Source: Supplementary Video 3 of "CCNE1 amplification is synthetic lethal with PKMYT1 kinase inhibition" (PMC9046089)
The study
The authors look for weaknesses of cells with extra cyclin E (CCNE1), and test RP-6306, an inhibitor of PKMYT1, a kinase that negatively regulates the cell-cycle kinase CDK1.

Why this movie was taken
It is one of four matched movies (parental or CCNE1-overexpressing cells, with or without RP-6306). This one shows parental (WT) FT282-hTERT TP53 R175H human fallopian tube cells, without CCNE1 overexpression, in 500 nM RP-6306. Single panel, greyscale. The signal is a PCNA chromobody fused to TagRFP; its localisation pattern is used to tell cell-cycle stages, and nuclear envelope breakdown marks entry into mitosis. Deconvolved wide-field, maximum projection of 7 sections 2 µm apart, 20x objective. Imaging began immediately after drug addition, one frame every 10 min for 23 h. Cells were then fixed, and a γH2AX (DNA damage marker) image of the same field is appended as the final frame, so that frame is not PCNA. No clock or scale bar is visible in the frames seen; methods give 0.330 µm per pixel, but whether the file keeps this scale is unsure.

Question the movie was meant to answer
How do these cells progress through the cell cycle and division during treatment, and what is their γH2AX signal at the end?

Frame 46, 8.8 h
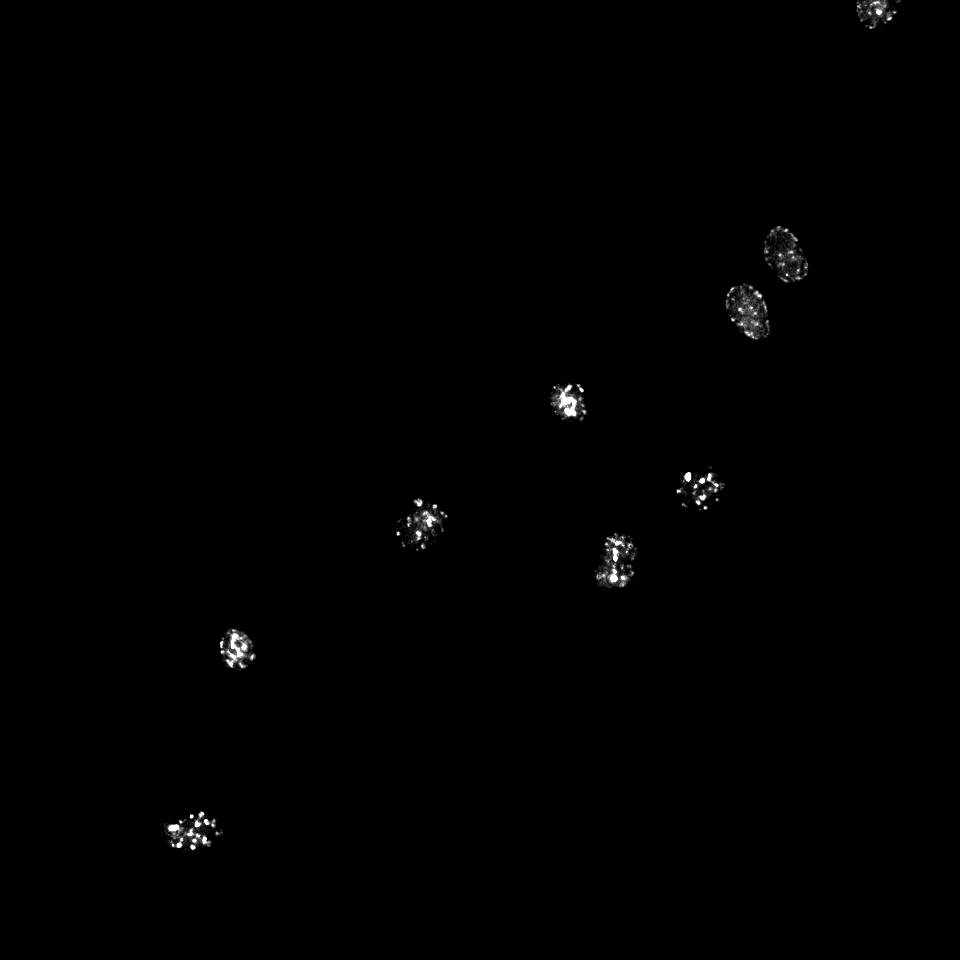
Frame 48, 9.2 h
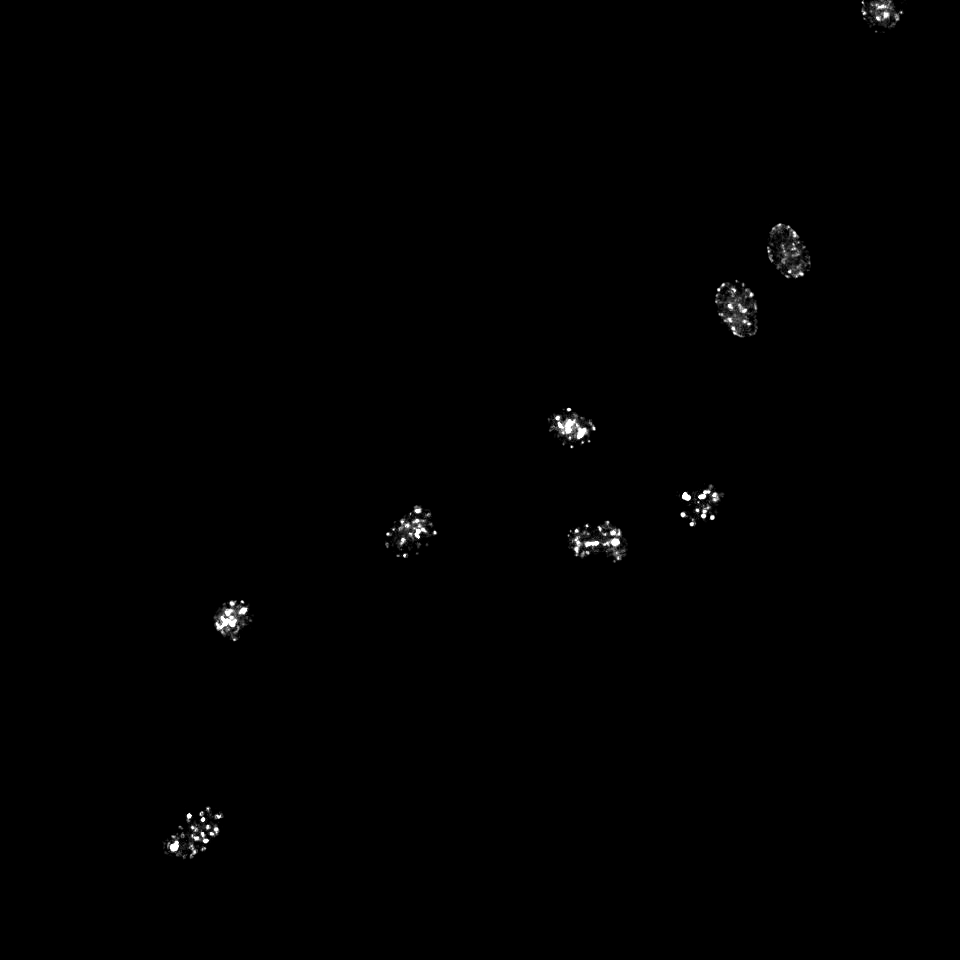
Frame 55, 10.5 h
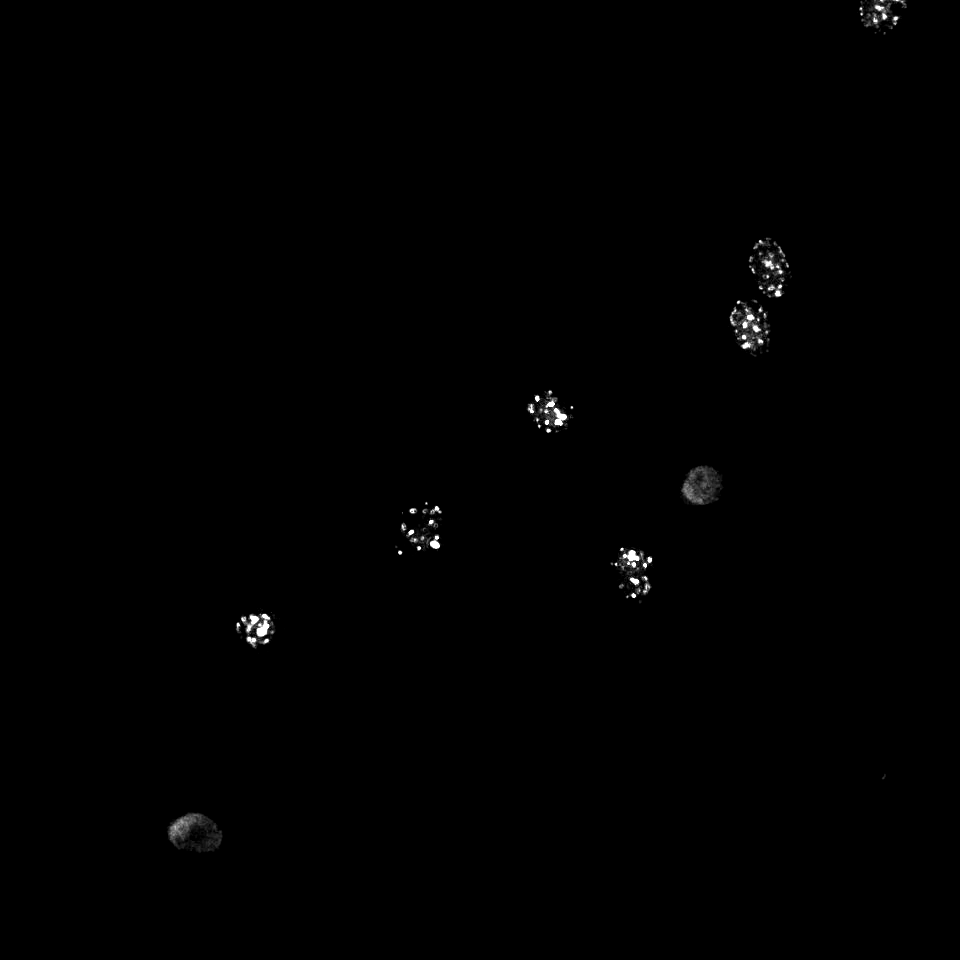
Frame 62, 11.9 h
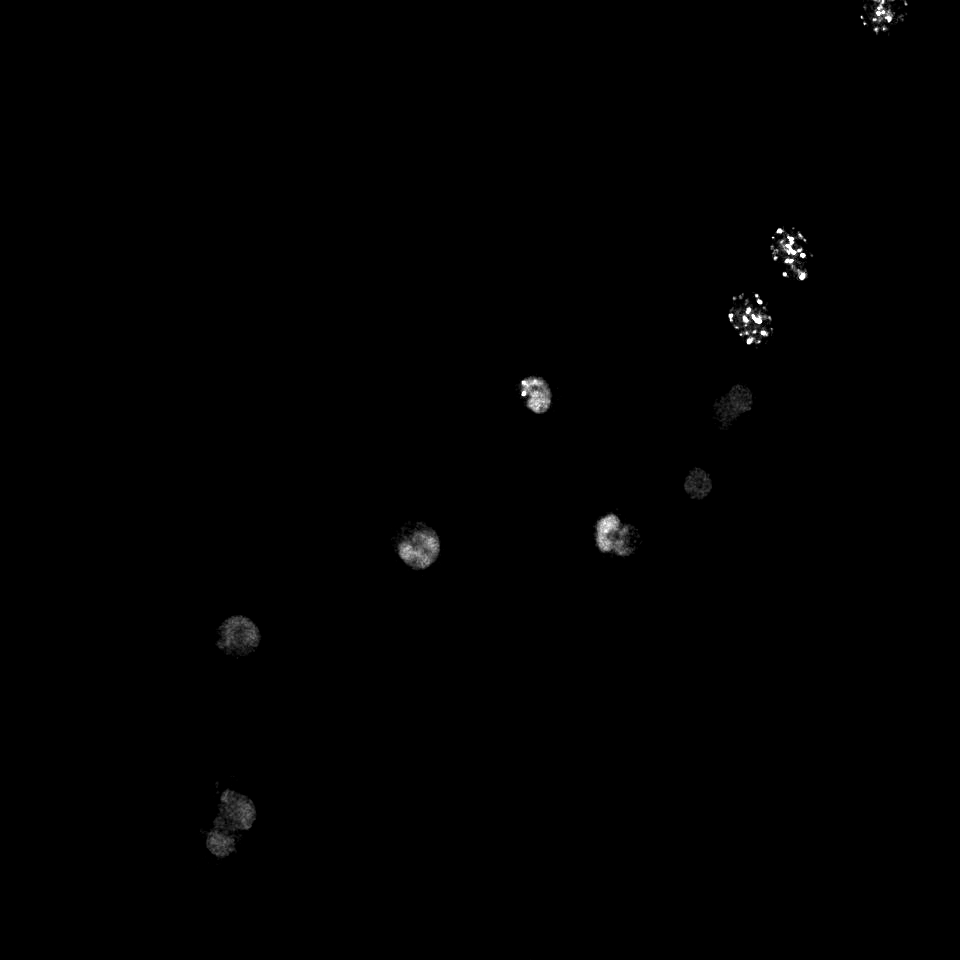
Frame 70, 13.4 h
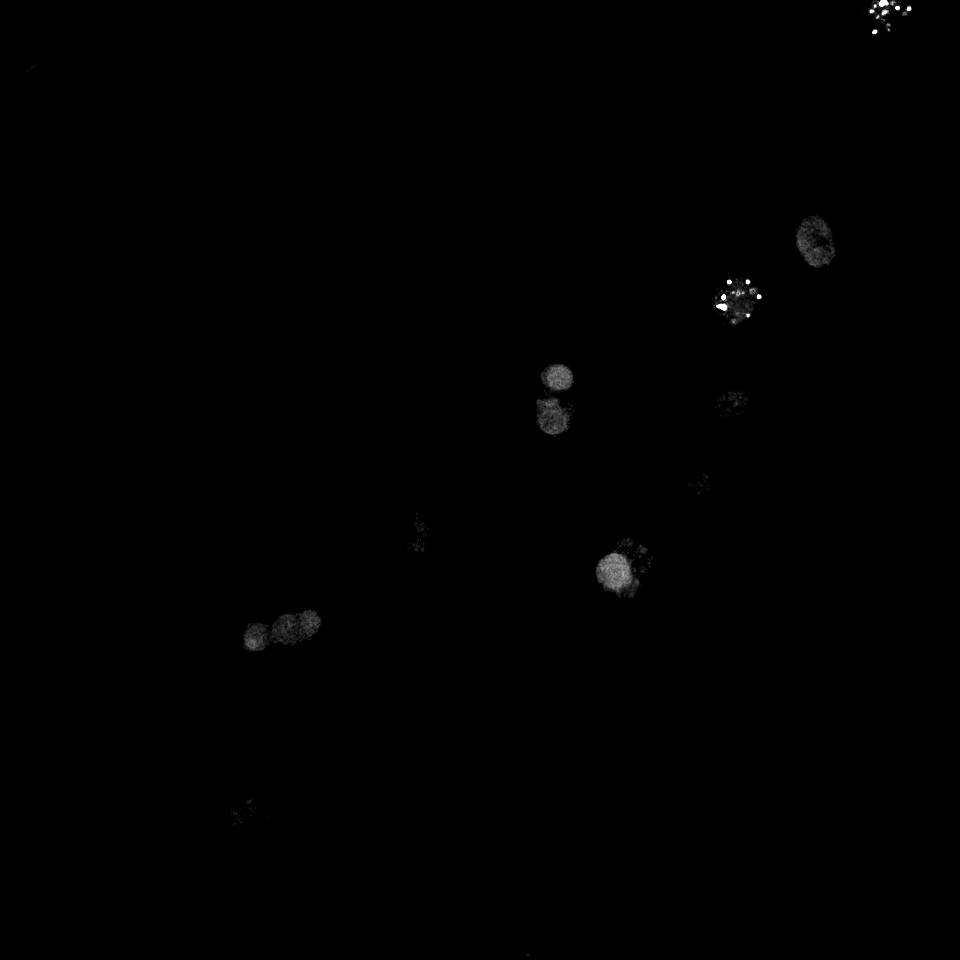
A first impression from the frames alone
The two lobes hold different free PCNA pools just before mitosis, suggesting two separate, roughly half-size nuclei sharing one genome. Seen: as foci clear (frames 61-62), one lobe fills brightly with diffuse PCNA while the other stays dim, with a rim and perhaps one focus. By frame 65 the cell is a single round mitotic body, about as wide as neighbouring mitotic cells. Each lobe had been clearly smaller than a neighbouring nucleus. Established: freely diffusing PCNA should equilibrate within one continuous nucleoplasm far faster than 10 min. Inference: the lobes are separate compartments or joined by a very narrow neck, and the ordinary mitotic size argues against a doubled, tetraploid binucleate cell. A roughly diploid genome split between two nuclei by an earlier faulty division would fit both facts. It would also be a natural test of whether two nuclei in one cytoplasm end S phase together. The notes left 'one lobed nucleus or binucleate' open and did not use the unequal filling.

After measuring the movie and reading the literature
Two-lobed nucleus lights unevenly; cause cannot be settled
In one cell out of eight, a two-lobed nucleus is bright in one lobe and nearly dark in the other shortly before mitosis; an imaging effect is the likelier cause, but no test available here shows whether the lobes are two nuclei or one.

Whether these lobes are two nuclei cannot be told from this movie. The deciding tests (z-stacks, an envelope marker, bleaching between lobes) are not available, and the control I could run only partly matches the cell.

What is seen: one of eight scored cells has a two-lobed nucleus from the first frame. As its replication foci clear, the left lobe is bright and the right nearly empty: medians 117 and 5 in frame 61, 149 and 50 in frame 62. Both are bright by frame 63, and the envelope has broken down by frame 65. The first reader's observation is confirmed.

Is it unusual? I applied one score to seven ordinary neighbours, foci excluded, in 28 frames with few foci left. Three of seven neighbours became one-sided, at ratios of 2.8 to 3.4, so a single-bodied nucleus can look half dim before mitosis. But none of the 28 frames reached 3.5, and the two-lobed cell reached 5.9 and 3.6. The stronger contrast counts against dismissing it as ordinary.

My first draft relied on a reversal: in frame 59 the right lobe is the bright one. That argument is now weak. Bright foci still fill 5% of the nucleus there, and an ordinary neighbour at 6% scores 35. Frame 59 could even be read as one lobe finishing replication first.

The likeliest cause, at about 55%, is imaging: one lobe tilting or lifting in a deconvolved maximum projection of only seven planes 2 µm apart, with diffuse signal lost around bright foci. This is inferred. The near-total loss and return of signal within about 20-30 min fits it better than stable separate pools. Truly different pools in separate nuclei get about 25%, including a rupture of one nucleus; the cytoplasm shows no leak, but the clipped background makes that weak.

Continuity is open, about even. A dark cleft in frame 63 and pinched early frames favour separation; an unbroken outline favours one nucleus but is blurred. My valley test missed the visible cleft and decides nothing.

The size argument holds as measurement: 2225 px against 1844-2259 in five neighbours before mitosis, and 2705 against 2242-2810 in seven at breakdown. This argues against a doubled genome but fits one notched nucleus as well as two half-size ones.

The paper shows multilobular nuclei in treated CCNE1-high cells, not this. The nearest paper opened, PMC10338514, shows strong nuclear deformation before breakdown, without unequal PCNA. What remains is one unexplained cell.

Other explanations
(1) Two separate nuclei (or a very narrow neck) with truly different free PCNA: about 25%. For: a contrast not matched in 28 clean neighbour frames; cleft in frame 63; pinched waist with dark gap in several early frames; if frame 59 is taken at face value, one lobe cleared foci before the other, as separate nuclei might. Against: the right lobe would have to lose nearly all its signal between frames 60 and 61 and regain it by 62-63; both lobes pass through the same S-phase patterns. (2) Within (1), transient rupture of one nucleus with uptake by the other, about 5%: the left lobe rises from 80 to 118 as the right falls from 76 to 5; no signal in the surrounding ring (0.00-0.02), a weak test because background is clipped to zero. (3) Real unequal binding within one nucleus, or another cause not identified: about 20%. (4) Duplicate frames: excluded. Saturation: lobe medians are unsaturated.

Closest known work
Nearest opened: PMC10338514 (passages): nuclear shape fluctuations rise in late G2 and early prophase and become dramatic deformations as cells round up, ending in breakdown. Same: stage and deformation. Differs: envelope fluctuations, no PCNA, no unequal lobes. PMC3447815 (passages): PCNA chromobody in HeLa; foci resolve, G2 lasts 129 ± 15 min, then signal spreads at breakdown. Differs: confocal, 21 sections at 0.75 µm; no lobed nuclei in the passages read. PMC6721583 (opening only): asynchronous micronucleated and multinucleated cells. Left as new: only the unequal lobes themselves, in one cell and unexplained; searches were limited.

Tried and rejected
Reversal of the dim lobe in frame 59, used in the first draft as the main argument against separate pools, is downgraded: the score fails in neighbours with similar focus load. Lobe tracking by the large focus is one landmark at 10-min steps. Neck width never fell to zero, but with a low threshold after blur it cannot exclude a gap; the early-frame crops show a dark gap at the waist. Valley depth between lobes is uninformative: 0.20-1.06 here, 0.25-1.19 in neighbours, and it missed the cleft visible in frame 63. Strict automatic breakdown detection found 0 then 3 events in the main movie and was loosened. A ratio of 9.4 one frame before breakdown in a neighbour was dropped because its mask may include leaked signal. A check returned nothing.

